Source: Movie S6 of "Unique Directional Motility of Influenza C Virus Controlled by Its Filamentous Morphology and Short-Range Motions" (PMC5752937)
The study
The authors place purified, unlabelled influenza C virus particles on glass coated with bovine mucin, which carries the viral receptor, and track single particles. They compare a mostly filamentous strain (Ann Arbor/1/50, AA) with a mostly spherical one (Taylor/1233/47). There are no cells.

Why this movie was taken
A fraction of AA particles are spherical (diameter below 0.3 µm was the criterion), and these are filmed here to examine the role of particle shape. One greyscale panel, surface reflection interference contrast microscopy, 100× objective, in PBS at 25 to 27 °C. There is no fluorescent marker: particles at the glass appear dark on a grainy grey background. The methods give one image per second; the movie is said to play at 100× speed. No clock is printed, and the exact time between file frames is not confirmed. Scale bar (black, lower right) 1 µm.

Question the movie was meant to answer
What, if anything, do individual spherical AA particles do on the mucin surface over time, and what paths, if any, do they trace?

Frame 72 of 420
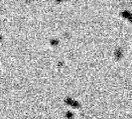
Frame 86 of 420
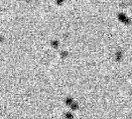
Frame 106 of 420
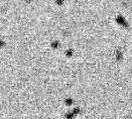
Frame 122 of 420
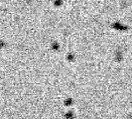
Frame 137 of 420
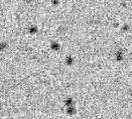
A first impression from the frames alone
The same virion repeats a cycle: creep, fade, hop, darken. Seen: the notes treat its steps as separate events. In sequence they recur. The virion is faint before a hop (about frames 72, 252, 300, 348, 396), appears darker after it (84, 264, 312, 360, 408), then fades again. The first full cycle lasts about 190 frames, later ones about 40-50. Inference: this looks like stick-slip. A virion could consume receptors in its patch, loosen, hop to a fresh patch and tighten again. Shortening cycles could mean fewer remaining receptors or fewer engaged HEF. Chance alternation in a weakly held particle is the alternative.

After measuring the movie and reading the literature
Faint virus suddenly jumps and darkens
One round influenza C particle on mucin-coated glass five times sat faint, then shifted sideways by a quarter to half a micrometre and turned darker within a frame or so, but these events do not form a regular repeating cycle and the other particles measured do not show them as a rule.

A faint round virion in the middle of the movie was said to creep, fade, hop and darken in a repeating, shortening cycle. The causal tests this needs, receptor density and esterase activity against dwell length, cannot be run on this movie, and the anti-esterase movie S2 gave no result. The cycle itself came out against the claim.

There are about 16 rises and 17 falls of contrast, not five. Several faint spells end without a large step, and contrast can recover nearly in place. Intervals between large steps are 189, 44, 46 and 55 frames: one long, then flat. Only one of five steps follows a clear progressive fade. Pre-step faintness is suggestive (four of five in the faintest third of frames).

What is real is the event. At frames 74, 263, about 308, 352 and 407 the faint virion appears 235-500 nm away and darker within a frame or so, with no gap. Contrast rises at five of five large steps and eight of nine of 3 px or more; no circular shift matches this, and it exceeds what equally faint moments without a step show (p=0.004). Contrast rises and falls both coincide with two to three times the usual displacement. Neighbours stay steady, vacated ground leaves no ghost, and frames are not duplicated, so focus, background subtraction and splicing are unlikely. The virion was picked for its looks, so these statistics describe it alone.

The cause is inferred. Dark should mean closer contact, and the authors read shrunken images as reduced adhesion. The virion probably loses contact and regains it as it lands elsewhere. Rocking of a slightly elongated particle may explain small pulses, but 400-500 nm jumps exceed its size. Against simple loosening, the faintest frames are the least mobile, though many belong to one dwell, and speed and contrast correlate only weakly overall.

It does not generalise. Another isolated particle here darkened in one of two steps, spherical Taylor virions in 16 of 27, and AA filament movies in 7 of 15. Single look-alike events occur in S4 and S5, where the authors describe filaments standing up and flopping down.

The source reports crawling, gliding and filament flapping but plots no contrast over time and calls spherical AA motion gradual. The mechanism was already drawn for influenza A in 2017: tight binding, receptor degradation, loose state, move, rebind (PMC5366856). What is left as new is a contrast change locked to jumps in one influenza C virion: a new case of a known kind.

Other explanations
1) Standing and flopping of a slightly elongated particle, as the authors describe for filaments. For: small reversible shifts (2-3 px) with dark pulses, size changes, look-alikes in filament movies S4/S5. Against: 413-499 nm jumps exceed a particle under 0.3 um; the dark spot is hardly more elongated than round neighbours. About 0.25 as the whole story; probably contributes to small pulses. 2) Replacement of one virion by another. For: unlabelled particles cannot be identified; frame 263 could be this. Against: five times with no gap, within 0.5 um; small steps are continuous. Under 0.05 for all, about 0.1 for frame 263. 3) Local mucin height or static background. Against: contrast 105 to 180 almost in place. About 0.05. 4) Focus, lamp, drift, compression or background subtraction. Against: neighbours steady, no ghost, no duplicates. About 0.03. 5) Regression to the mean or selection. Against, for darkening: matched control p=0.004. It remains open for the claim that fading predicts a hop, and choosing this virion for its looks is uncorrected.

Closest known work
Nearest: PMC5366856 (opened, passages read), influenza A on fetuin glass: crawling and gliding, gliding finished within 0.1 s, argued not to be virion replacement; Fig 5 model (caption) = tight binding, receptor degradation, loose state, move, tight binding at a new site. Same as the reader's mechanism; differs in virus and in TIRF fluorescence imaging. What is left as new: a label-free contrast change locked to the jumps, in one spherical influenza C virion. PMC5752937 (source, opened): see above. PMC6107293 (opened): enzyme-driven rolling of influenza A, bound until receptors are depleted; ensemble biolayer interferometry. PMC10214370 (opened): density-dependent influenza motility; dissociation may rise as receptors are cleaved; no hop-linked intensity in the passages read. PMC5047597 (opened): stop-and-go virions, unbinding and rebinding, adhesion strengthening on bilayers. PMC10891099 and PMC9228586 (abstracts only): burnt-bridge motors.

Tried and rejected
Common focus or lamp change; background-subtraction ghosts; position-dependent contrast; regression to the mean for darkening; shortening cycle (189, 44, 46, 55 frames); a general rule across particles; a general speed-contrast correlation (rho 0.13 at zero lag); strong elongation in the dark state. The first combined run of other movies returned nothing, and S2, the anti-esterase movie, was not rerun. The linking tracker broke at frame 263, so the target was followed with a dedicated path tracker. Not possible here: height calibration, receptor density, esterase comparison of dwell lengths.

